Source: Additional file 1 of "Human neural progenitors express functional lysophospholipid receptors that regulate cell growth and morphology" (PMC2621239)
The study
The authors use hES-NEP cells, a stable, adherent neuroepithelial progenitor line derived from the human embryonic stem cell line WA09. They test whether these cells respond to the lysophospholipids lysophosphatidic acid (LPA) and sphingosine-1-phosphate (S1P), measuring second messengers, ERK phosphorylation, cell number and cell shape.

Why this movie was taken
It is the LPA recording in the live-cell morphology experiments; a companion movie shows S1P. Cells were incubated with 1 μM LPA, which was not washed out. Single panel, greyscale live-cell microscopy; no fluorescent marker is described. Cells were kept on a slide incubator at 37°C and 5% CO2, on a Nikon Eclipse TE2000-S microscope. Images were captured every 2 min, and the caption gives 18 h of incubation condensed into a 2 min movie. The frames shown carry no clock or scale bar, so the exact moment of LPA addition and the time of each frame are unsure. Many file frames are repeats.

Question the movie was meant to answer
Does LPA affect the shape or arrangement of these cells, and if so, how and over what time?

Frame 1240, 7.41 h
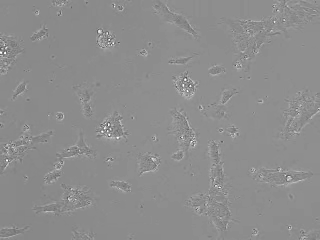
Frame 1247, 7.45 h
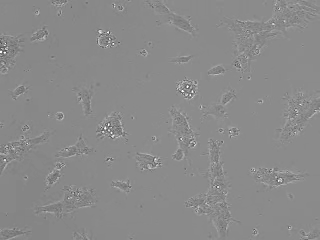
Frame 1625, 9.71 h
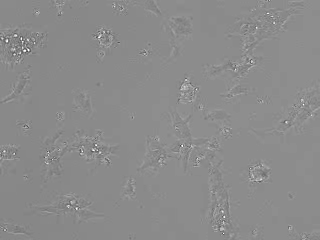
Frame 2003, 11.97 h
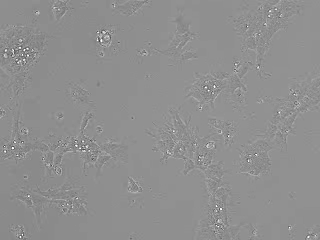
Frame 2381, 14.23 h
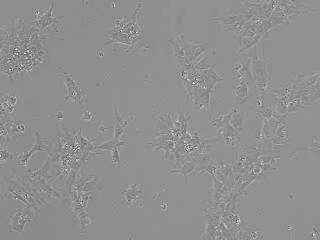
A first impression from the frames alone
Three long-compact islands relax around the time a neighbour touches them, suggesting contact-gated recovery. Seen, with timings from the notes: the left-central island broadens after contact from 8.43 h, the central island flattens between about 11.05 and 11.22 h as a process reaches it, and the upper-left island flattens from about 13.13 h as a flat neighbour reaches its margin. LPA should be fairly uniform across so small a field, yet releases are hours apart. Inference: a new cadherin contact or an outward pull may tip a contracted island into the spread state, giving a long wait followed by quick release. Counterexamples matter: the collapsed lower-right spindle re-spreads without an obvious new contact, and a small round cell touched by the left-central island does not flatten. The summary noted two cases; the left-central island is a possible third.

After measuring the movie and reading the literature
Some rounded clumps flatten as a neighbour touches
After a lipid signal balls up human neural progenitor cells, two of six clumps that we watched being touched flattened cleanly within about ten minutes of a neighbour's arrival, but three others flattened with no touch that we could see, so touch is not required and its causal role is untested.

The tests that would show cause (blind scoring, randomised contact times, a vehicle movie, blocking contact) were not done, so what follows is timing only.

LPA makes these human neural progenitors pull into compact islands, which later spread again. The first reader proposed that a neighbour's touch sets off spreading. I followed the three named islands, looked for exceptions, and did the same in the S1P movie. Of six islands followed through a contact, two flatten cleanly afterwards, one probably does, two were already changing, and one is pulled and becomes compact again.

The upper-left island is the best case. It is balled up and alone from about 1 h to 13.0 h. Area stays near 675 px for the last 1.3 h, though it had crept up over the previous hours. A thin neighbour meets it at about 13.06-13.13 h. By 13.20 h it covers about 1030 px and its phase-bright texture is fading. Some of that area may be the neighbour's lamella.

The other two named islands are weaker. The central island loses height from about 9.7 h, before its contact at 11.1 h, which coincides with a further step. The left-central island is tugged out of shape at about 8.3-8.5 h and then re-compacts: traction, not release.

Contact is not needed, as far as can be seen. The LPA lower-right island grows from 557 to about 1000 px while separate, and a small round cell nearly doubles before anything joins it. In S1P a left-mid island flattens alone, in the same window as a touched one. Thin processes could have been missed.

The other S1P cases are mixed. A small cell stays round until touched at about 11.54 h and is flat within about ten minutes. An upper island disperses soon after being reached at about 9.45 h, with slight growth beforehand. A lower island was already elongating before it joined.

The best reading is uneven recovery as the agonist fades, with contact perhaps hastening islands near release. An obligatory gate is contradicted by the three untouched cases. A real trigger in some islands is about one in five. Cadherin signalling and pull are both inference.

The source paper reports reversible rounding, ROCK dependence and an agonist-stability explanation (Figures 7-9), not contact timing. The nearest opened work shows N-cadherin substrates lowering RhoA activity in neural progenitors and contact altering round shape on soft gels. What is left as new is the timing in two of six islands.

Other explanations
1. Contact triggers release, by cadherin signalling or pull (about 20% as a real cause in some islands; under 5% as an obligatory gate). For: 2 of 6 clean, 1 of 6 probable. Against: three releases without visible contact; left-central re-compacts after a pull; compact S1P islands merge early without flattening (seen, not counted). Signalling and pull cannot be separated in transmitted light.

2. Reverse order: an island starting to spread makes the contact (about 10% as the main account). For: central, left-central and S1P lower-left change first; S1P upper grows 474 to 541 px before contact; upper-left extends a small process toward the neighbour by 13.06 h. Against: upper-left body area is flat in the last 1.3 h.

3. Segmentation or focus artefact (about 5%). For: masks merge at or before contact (S1P small-cell mask fuses at 11.46 h, before the by-eye touch at 11.54 h), so contact times are good to about 5 min; S1P image jumps at frames 321-609. Against: shape and phase change are visible by eye.

4. Chance and selection. The clean cases were chosen after the fact and no null was computed, so coincidence is not excluded.

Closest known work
Nearest on mechanism: PMC4526632 (opened, passages). N-cadherin-coated substrate lowers active RhoA in mouse ES/iPS-derived neural progenitors and promotes outgrowth; a RhoA activator reduces it. Same: plausible link from cadherin to less Rho/ROCK. Differs: coated substrate, no LPA/S1P, no touching neighbour, no timed release.

Nearest on behaviour: PMC2711623 (opened, passages). Its abstract says cells of a given density keep their stiffness-dependent (round on soft gel) shape unless very close to or touching others. Differs: gels and other cell types, not drug-induced rounding.

Same cells: PMC2621239 (opened); reversible rounding, no contact analysis.

Abstract only: PMC5629210 (junctional cortactin/SRGAP1 lowers RhoA contractility); PMC4357610 (same group, hNP differentiation).

What is left as new: only the timing of flattening against neighbour arrival in LPA/S1P-rounded neural progenitors, clean in 2 of 6 islands. Searches found no direct match, in open PMC titles and abstracts only.

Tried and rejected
- Automated census with contact detection: many false merges from debris and reconnecting fragments; used only for growth before a merge.
- Texture-mask tracking of the central island fused with the lower cluster; the box measure still merges at contact.
- S1P upper and lower-left masks merged early, so judged by eye. Fixed-disc SD for S1P upper: 11-13 at 8.7-9.2 h, 10.9 at 9.25-9.33 h before contact, 11.5 at 9.41 h, then 8.8-10.1 at 9.56-9.72 h: mostly after contact, with a slight earlier dip.
- S1P left-mid mask falls to 417-463 px after 11.3 h while the island looks flat and faint; the mask loses flat cells, so areas of flat islands are underestimates.
- LPA small-round tracking crashed; the a check track was used.
- High-gain zooms were saturated, redrawn in checks.
- Blind scoring and a randomised-contact null were not done.

